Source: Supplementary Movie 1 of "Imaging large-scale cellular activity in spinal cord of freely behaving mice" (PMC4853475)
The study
The authors build miniaturized one-photon microscopes worn on the back, and adapt two-photon microscopy, to film calcium in neurons and astrocytes of the mouse spinal dorsal horn, under anaesthesia and in awake animals, during skin stimuli and natural behaviour.

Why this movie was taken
It is part of the basic description of neuronal recordings. A mouse under isoflurane anaesthesia, with a window over the spinal cord at the L4-L5 vertebra level, has dorsal horn neurons expressing the calcium sensor GCaMP6f (AAV9-CaMKII-GCaMP6f, injected 14 days before; brighter when calcium rises). The base of the tail is pinched with calibrated forceps; the pinch time and pressure for this clip are not stated in the text available. The view appears to be from the miniaturized one-photon microscope. Top panel: change in fluorescence relative to baseline (dF/F), in grey. Bottom panel: raw fluorescence in grey, with dF/F labelled in yellow-green. The printed clock runs from 0 to 15 s. Scale bar 100 µm.

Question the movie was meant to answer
Does calcium in labelled dorsal horn neurons change around a tail pinch, and if so in which cells, when and for how long?

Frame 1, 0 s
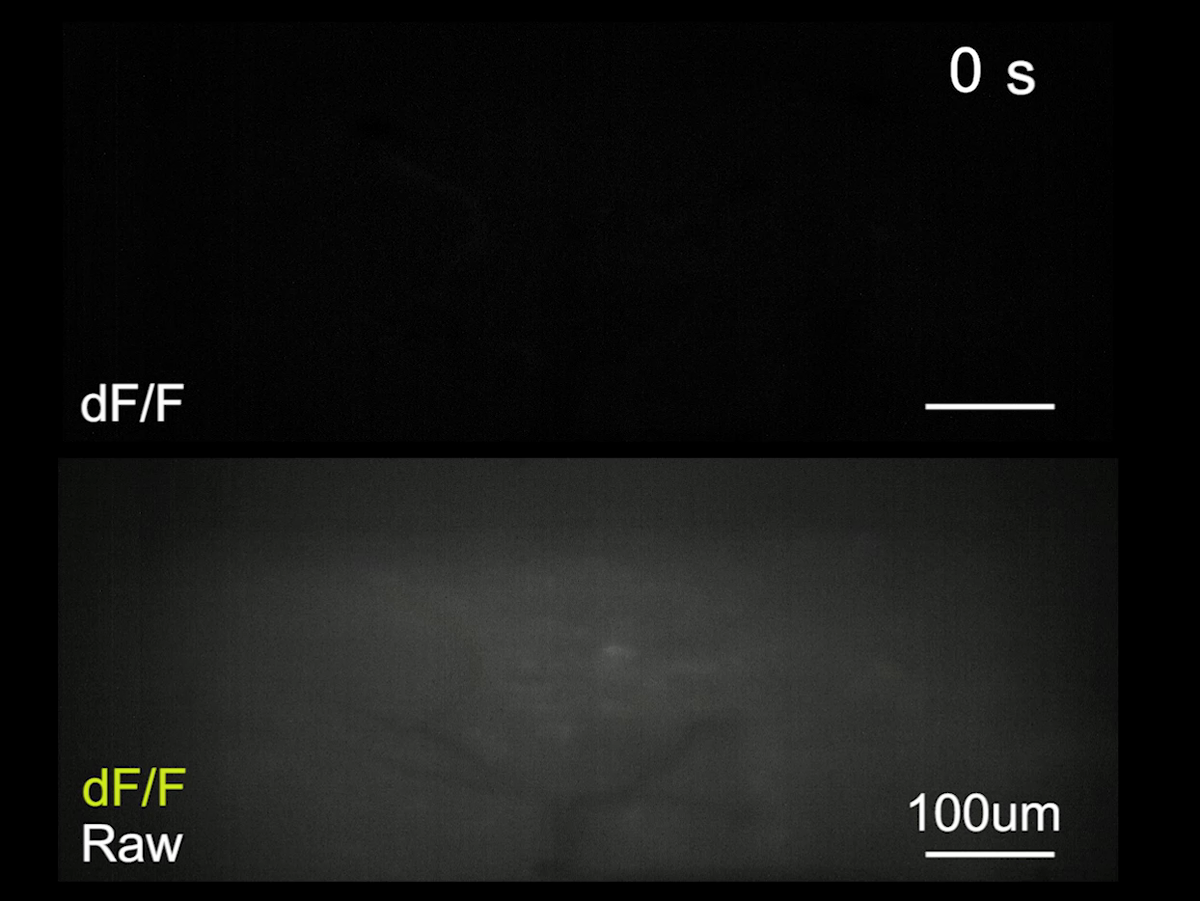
The dorsal horn is the spinal cord's first relay for touch and pain. Sensory fibres from the skin, including the Aδ and C fibres that respond to painful pressure, release glutamate onto its neurons, and local excitatory and inhibitory circuits shape what is passed on to the brain and to reflex pathways. When a neuron fires, calcium enters through voltage-gated channels and NMDA receptors; GCaMP6f binds it and brightens within a fraction of a second, then dims as pumps clear the calcium. The CaMKII promoter probably biases labelling toward excitatory neurons, so silent or unlabelled cells, including many inhibitory ones, would go unseen. A tail-base pinch should drive this pathway strongly, although isoflurane dampens spinal firing.

At the start, the labelled population is near its calcium baseline: dF/F is almost uniformly dark, with no cell body standing out. The raw image shows that sensor is present, as a diffuse glow, probably from neuropil and out-of-focus cells blurred together by one-photon imaging, with one small brighter spot that may be a strongly expressing neuron. It has no matching dF/F signal, so its brightness does not show that it is active now. The dark branching lines are probably blood vessels, whose haemoglobin absorbs light. Nothing here indicates whether the pinch has begun.

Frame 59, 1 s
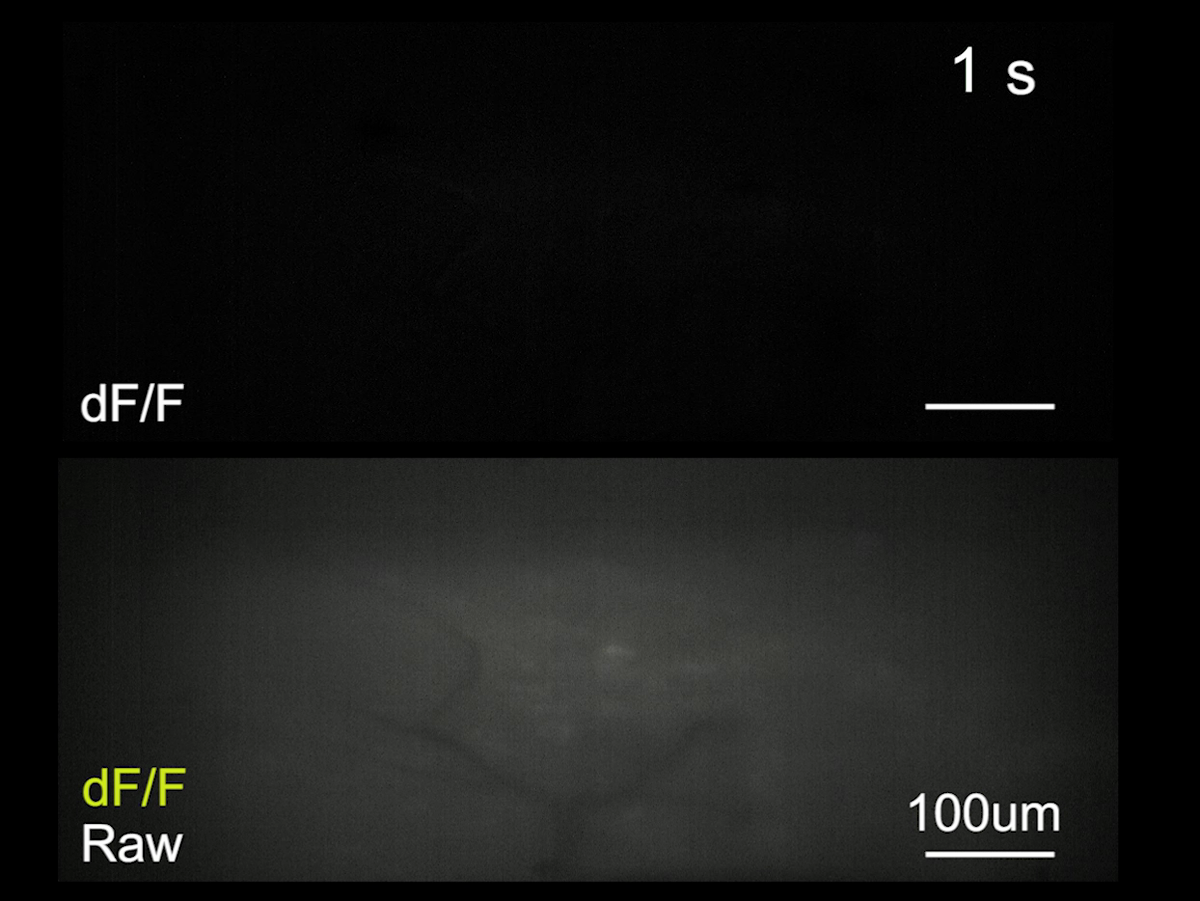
The labelled neurons stay near their calcium baseline for most of these two seconds. From about 1.8 s, a very faint, diffuse dF/F haze appears in the tissue between the curved vessel and the bright spot, and a little beyond it. No cell body stands out within it, and the spot itself does not brighten above its surroundings, which still fits a strongly expressing but quiet neuron.

If the haze is real, it may be the first calcium entry into dendrites and axons of the neuropil, or into neurons below focus, as sensory input begins to arrive. Such input could depolarise many fine processes before individual somata fire enough to stand out. That is a guess: the signal is barely above background, and a thin dF/F line along the curved vessel suggests that the tissue is starting to shift. The vessel itself sharpened only early on and then held steady while the haze appeared, so a large focus change is unlikely. A pinch response would need to strengthen and resolve into cells; so far, neither the haze nor the clock shows when the pinch occurs.

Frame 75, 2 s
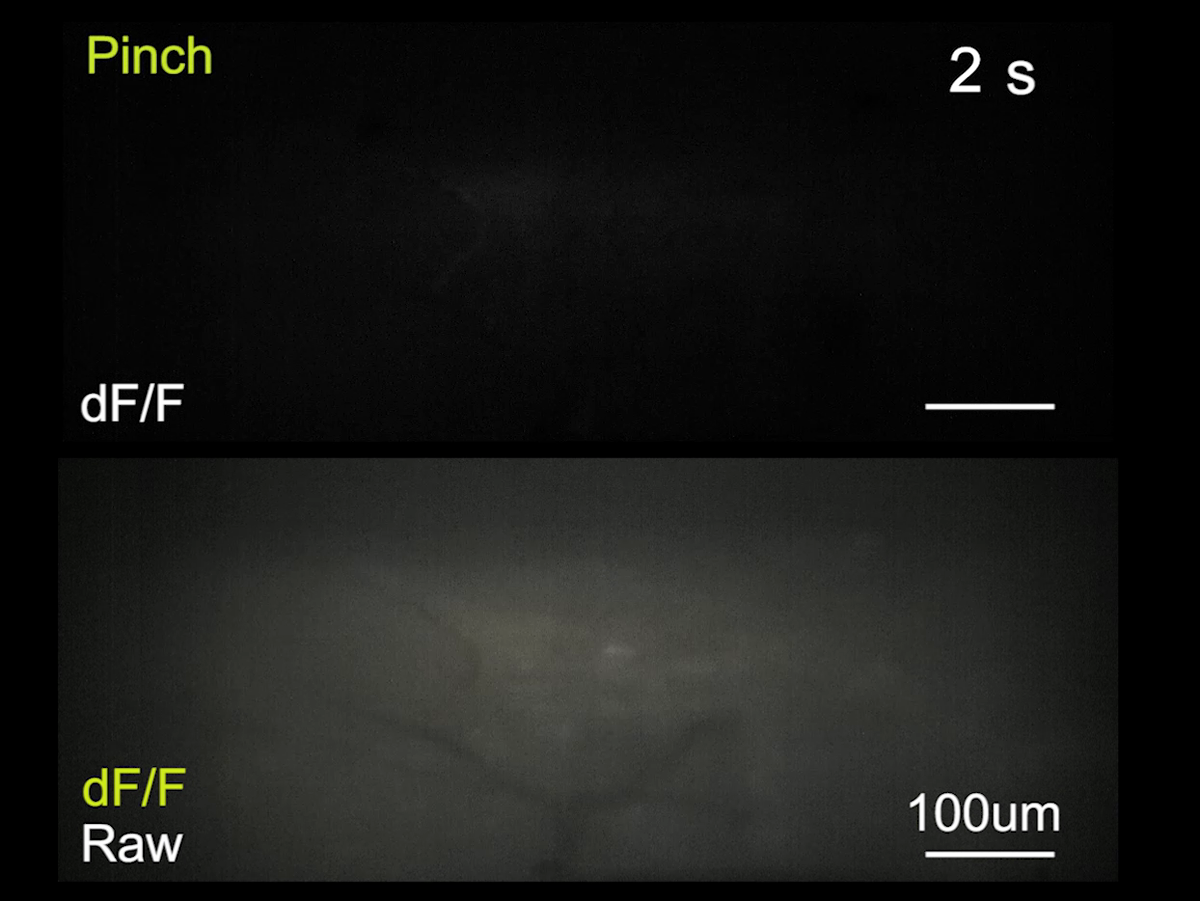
The pinch label appears at about 2.3 s, but the dorsal horn tissue between the curved vessel and the bright spot was already responding: roughly half of this interval's rise in dF/F comes before the label, and the rest continues the same ramp. The rise is a diffuse patch with no distinct cell bodies. It is probably calcium entering many dendrites, axons and out-of-focus neurons. If sensory input drives it, the forceps may have touched or begun to press a few tenths of a second before the label, whose timing accuracy is unknown. Conduction cannot reverse that order: over the few centimetres from the tail base, Aδ input should take around ten milliseconds and C-fibre input tens of milliseconds, and GCaMP6f's own rise time adds more delay. The bright neuron still shows no matching dF/F, so strong expression alone does not mark it as active.

Part of the signal may be movement: a thin dF/F line traces the vessel's edge, as a small tissue shift would produce, and it too was emerging before the label.

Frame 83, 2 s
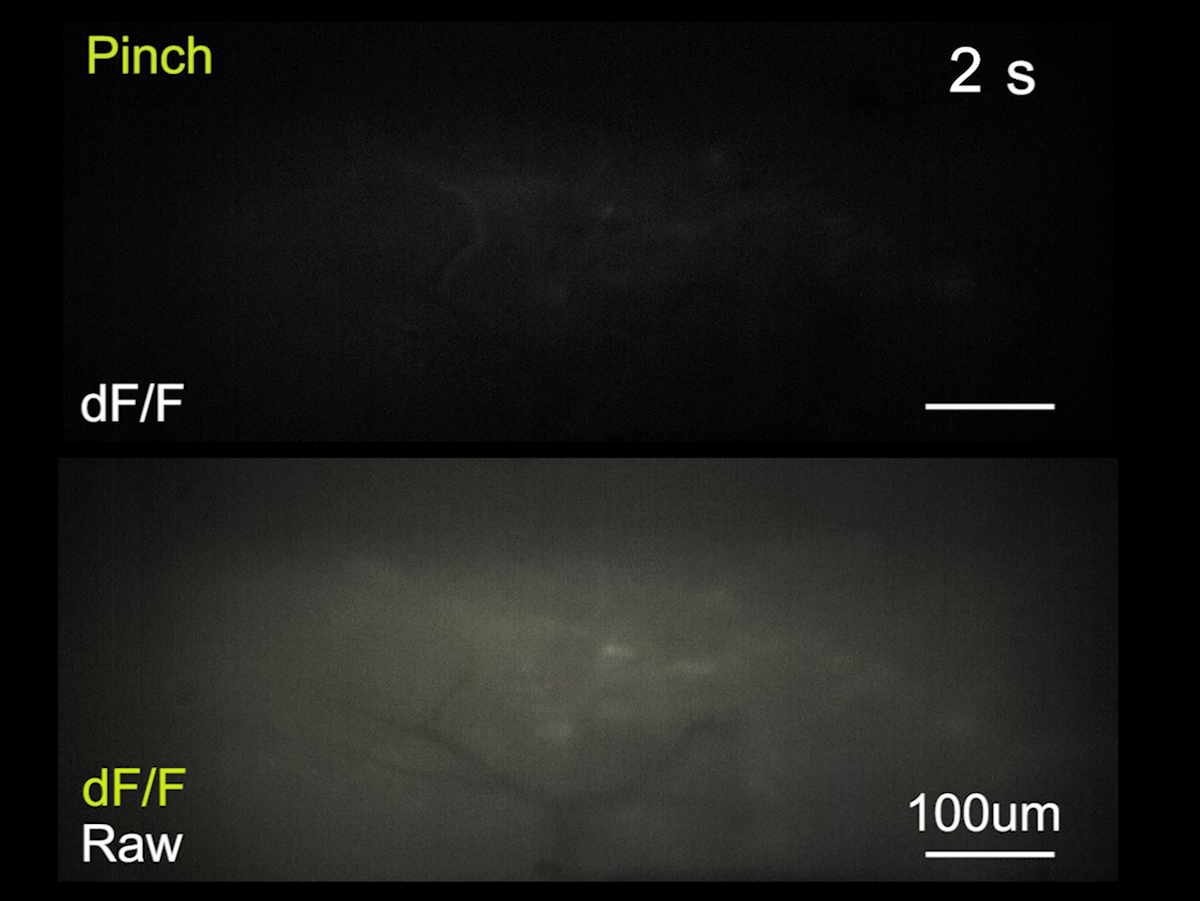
Several labelled dorsal horn neurons now probably join the response, as pinch-driven excitation spreads from fine processes to enough firing for cell bodies to stand out. A small dF/F spot first appears at the bright neuron, followed by elongated patches beside it, then fainter spots above, below and farther along the cord, spanning roughly 300 µm. The early neuropil patch becomes broader and less distinct. The bright neuron may therefore be active after all, revising my earlier reading of it as quiet.

This staggered order could reflect different synaptic drive, firing thresholds or sensor levels; it need not trace a wave from cell to cell.

The tissue is also moving, perhaps from a withdrawal reflex or a tug on the tail. The curved vessel loses its earlier dark outline while a dF/F line marks its former course, as expected if an absorbing vessel shifts away. The same shift could sharpen or displace bright cells, so these spots are candidate responders, more convincing if they keep brightening once the tissue settles.

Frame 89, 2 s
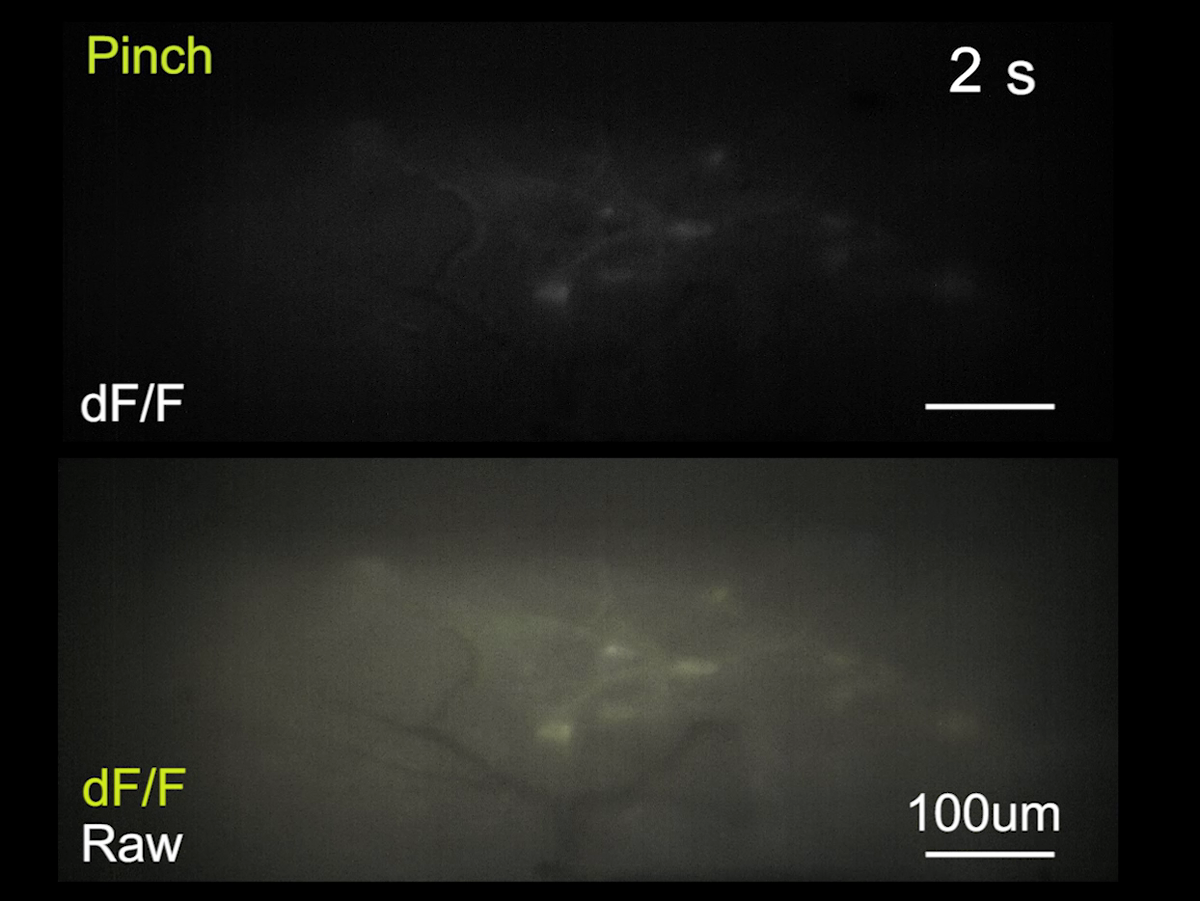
Calcium now rises strongly in a subset of dorsal horn neurons, probably because continuing pinch input has driven them to repeated firing, with calcium entering faster than pumps clear it. The cell below the bright neuron, barely visible before, climbs steadily to the strongest dF/F. The elongated cell beside the bright neuron follows, while several farther along the cord brighten more weakly. This uneven recruitment probably reflects differences in synaptic drive, inhibition, sensor level and depth.

A thin, curved dF/F strand also emerges between the two strongest cells. It may be a dendrite or axon filling with calcium as spikes invade it, but it does not establish that they are connected.

The sustained growth strengthens the case for real responses, although the curved vessel's dark outline returns too, so refocusing may sharpen the cells. The bright neuron brightens as well, but only by about half while its neighbours double or more. Its dF/F spot lies within about 3 µm of the raw soma, less than a cell's width, so a slow rise in that neuron is likely, with some contribution from movement possible.

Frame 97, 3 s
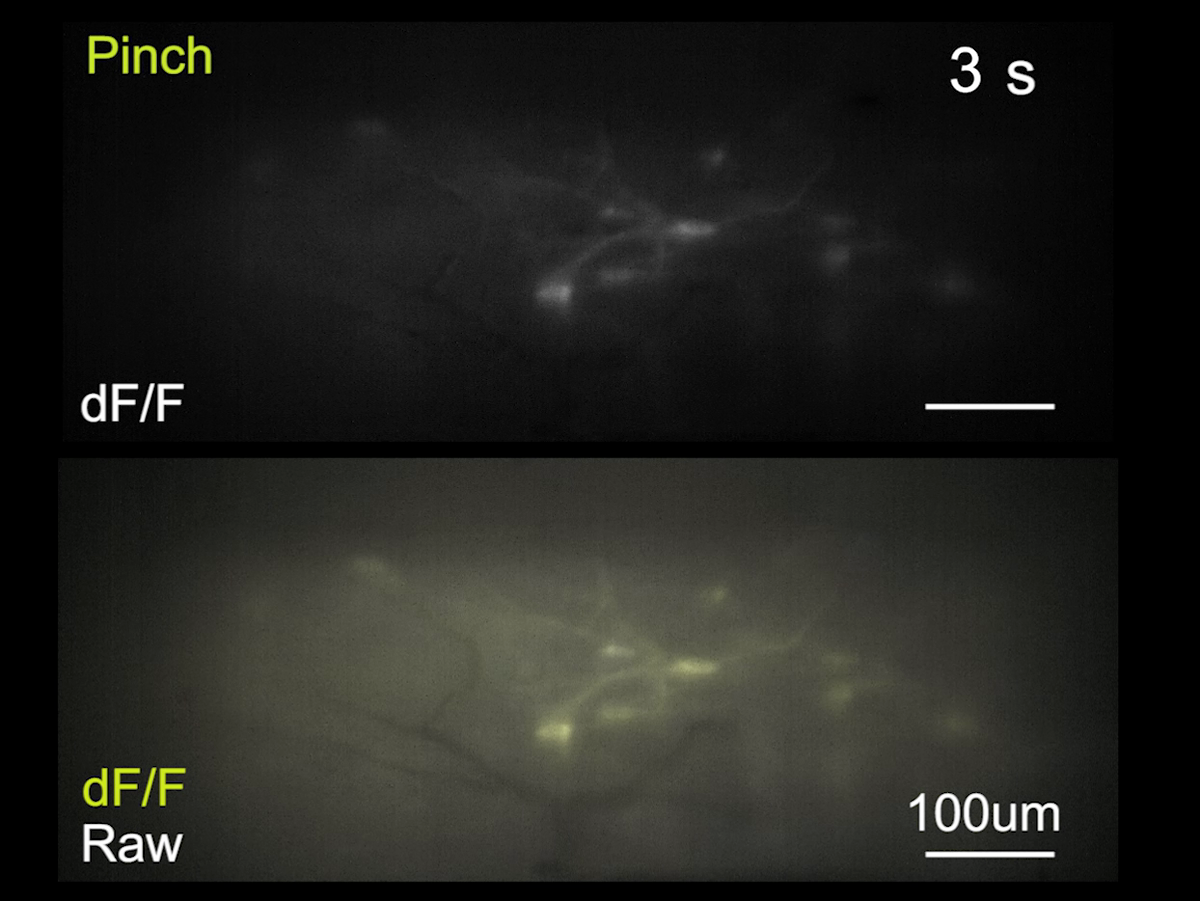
Calcium keeps building in the responding dorsal horn neurons while the pinch label stays on, and it now fills their fine processes as well. The cell below the bright neuron and the elongated cell are still the strongest. The curved strand between them brightens with them, and a second process becomes visible from the elongated cell, running about 100 µm along the cord before bending away. Fainter branches converge near the same cell. These neurites already existed and have not grown. Spikes invading them probably open voltage-gated calcium channels, with NMDA receptors adding calcium if they are dendrites. Overlap in the blurred one-photon view still prevents assigning each branch to a cell.

Recruitment also strengthens farther along the cord, most clearly in one of a pair of cells. The cells brighten in place while the vessel-edge dF/F line fades, so movement alone explains this poorly, although refocusing may sharpen the neurites. The bright neuron keeps rising too, by nearly half, but stays well behind the two leading cells, which nearly double; its small spot broadens to the shape of a soma.

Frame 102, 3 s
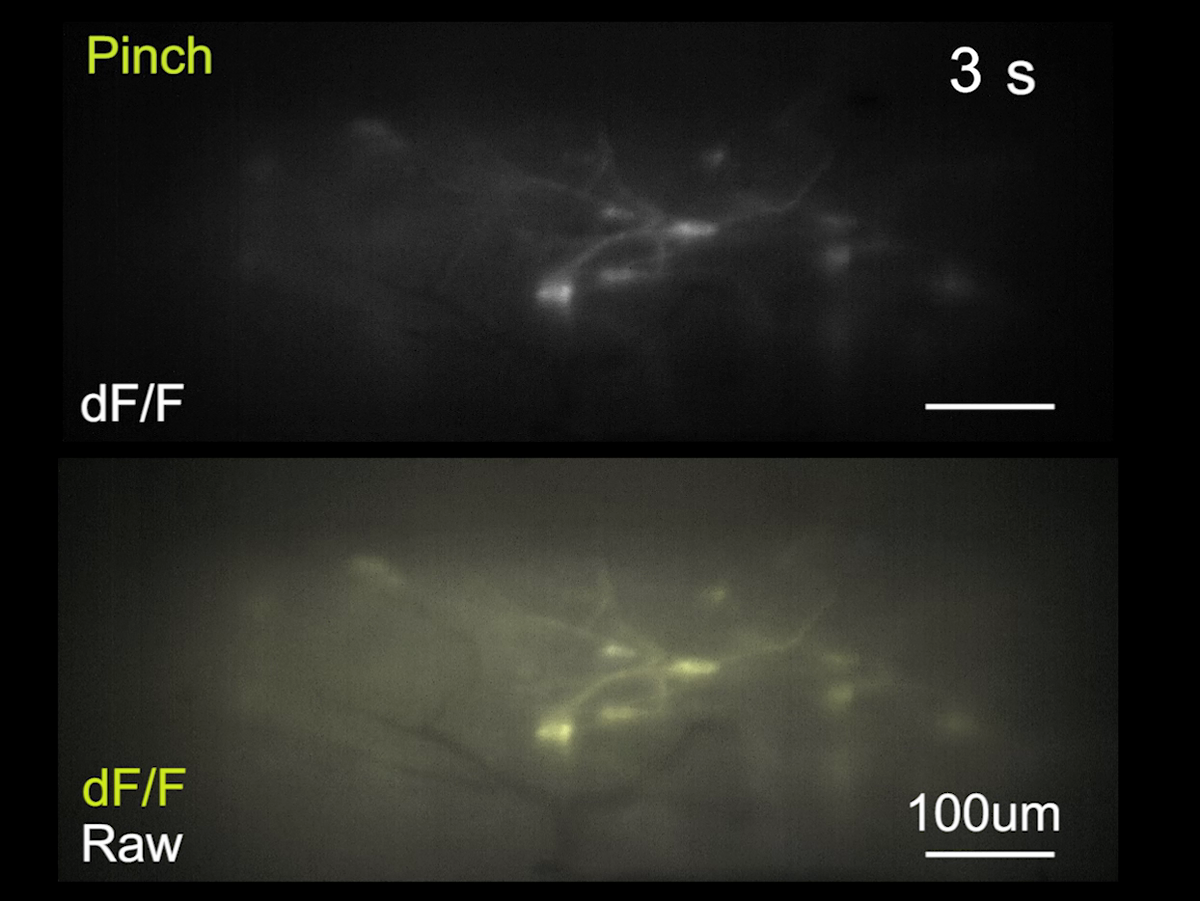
The dorsal horn neurons that already responded gain calcium fast under the pinch label, about as quickly as at any time so far. In less than two tenths of a second, dF/F climbs by more than a third in the cell below the bright neuron, in the elongated cell and in a smaller elongated cell beside them. Entry through repeated firing therefore still far exceeds removal by pumps and exchangers. The bright neuron gains by a similar proportion from a lower start, which makes it look like a real, slower responder. The long process becomes traceable past its bend, and a finer upward branch is clearer, so calcium is probably rising farther along existing neurites.

The response also strengthens at the opposite end of the field, where a previously faint, elongated patch becomes more distinct. Candidate responders now span about 450 µm along the cord. This could reflect tail input distributed by branching afferents and local interneurons, but the patch is too blurred to identify confidently as one cell body.

The curved vessel fades again, so a small focus shift could account for some of the newly visible branches and the distant patch. The central cells stay in place as they brighten, making their calcium rise more secure.

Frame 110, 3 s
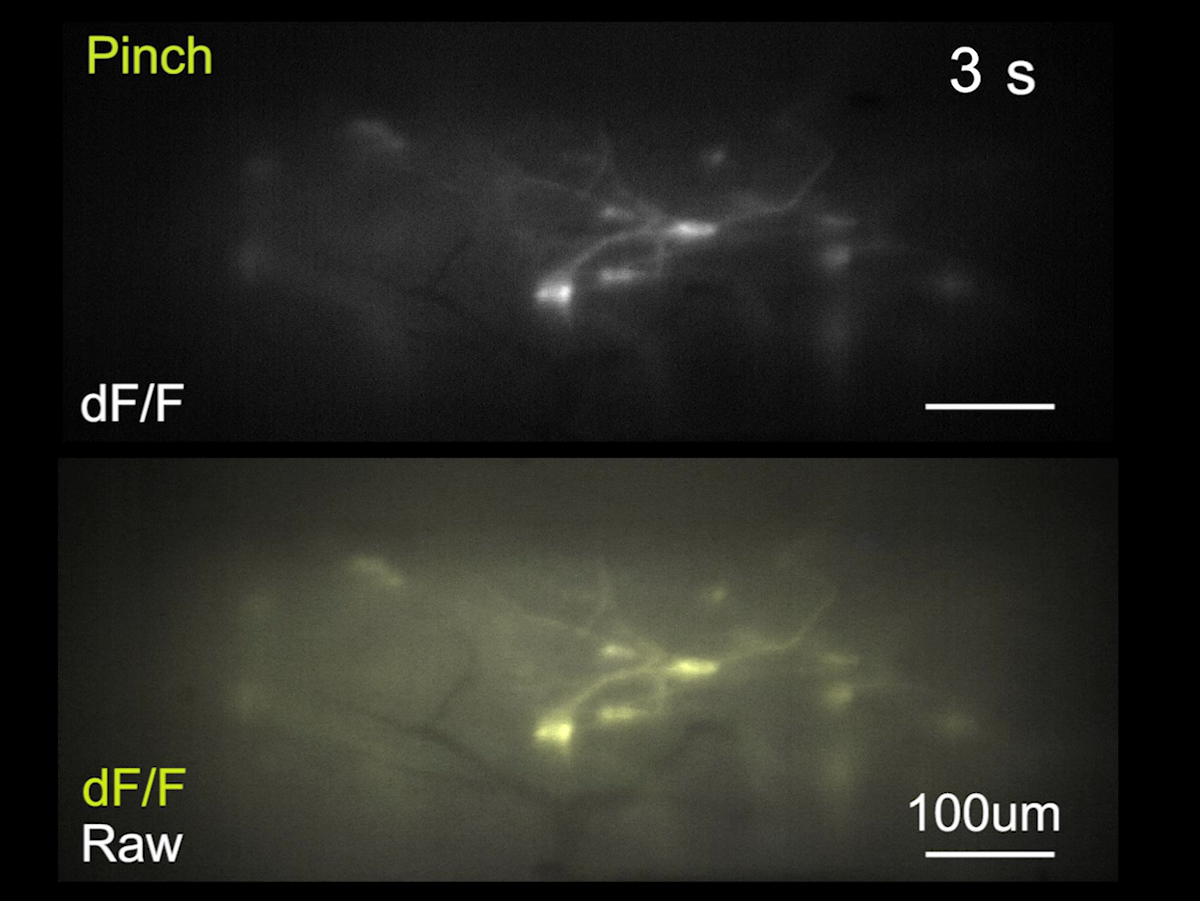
The most active dorsal horn neurons are still gaining calcium steeply under the pinch label, so entry from continued firing keeps outrunning removal. Over about a quarter of a second, the cell below the bright neuron, the elongated cell and the smaller elongated cell beside them all brighten by well over a third, at close to their earlier rate, and the cell below begins to reach the top of the display range. GCaMP6f reports calcium too slowly to show individual spikes here. The bright neuron rises at about half their pace.

Farther along the cord, beyond the earlier distant patch, a blurred spot becomes more distinct at the edge of the field, and a hazy patch below the paired cells strengthens. These may be deeper or later-recruited neurons, extending the candidate response past 500 µm.

A forked vessel nearby also darkens in both panels. Steady absorption should largely cancel in dF/F, so the vessel has probably shifted or come into focus, although activity-driven dilation is possible. Refocusing could therefore explain part of the new distant signal.

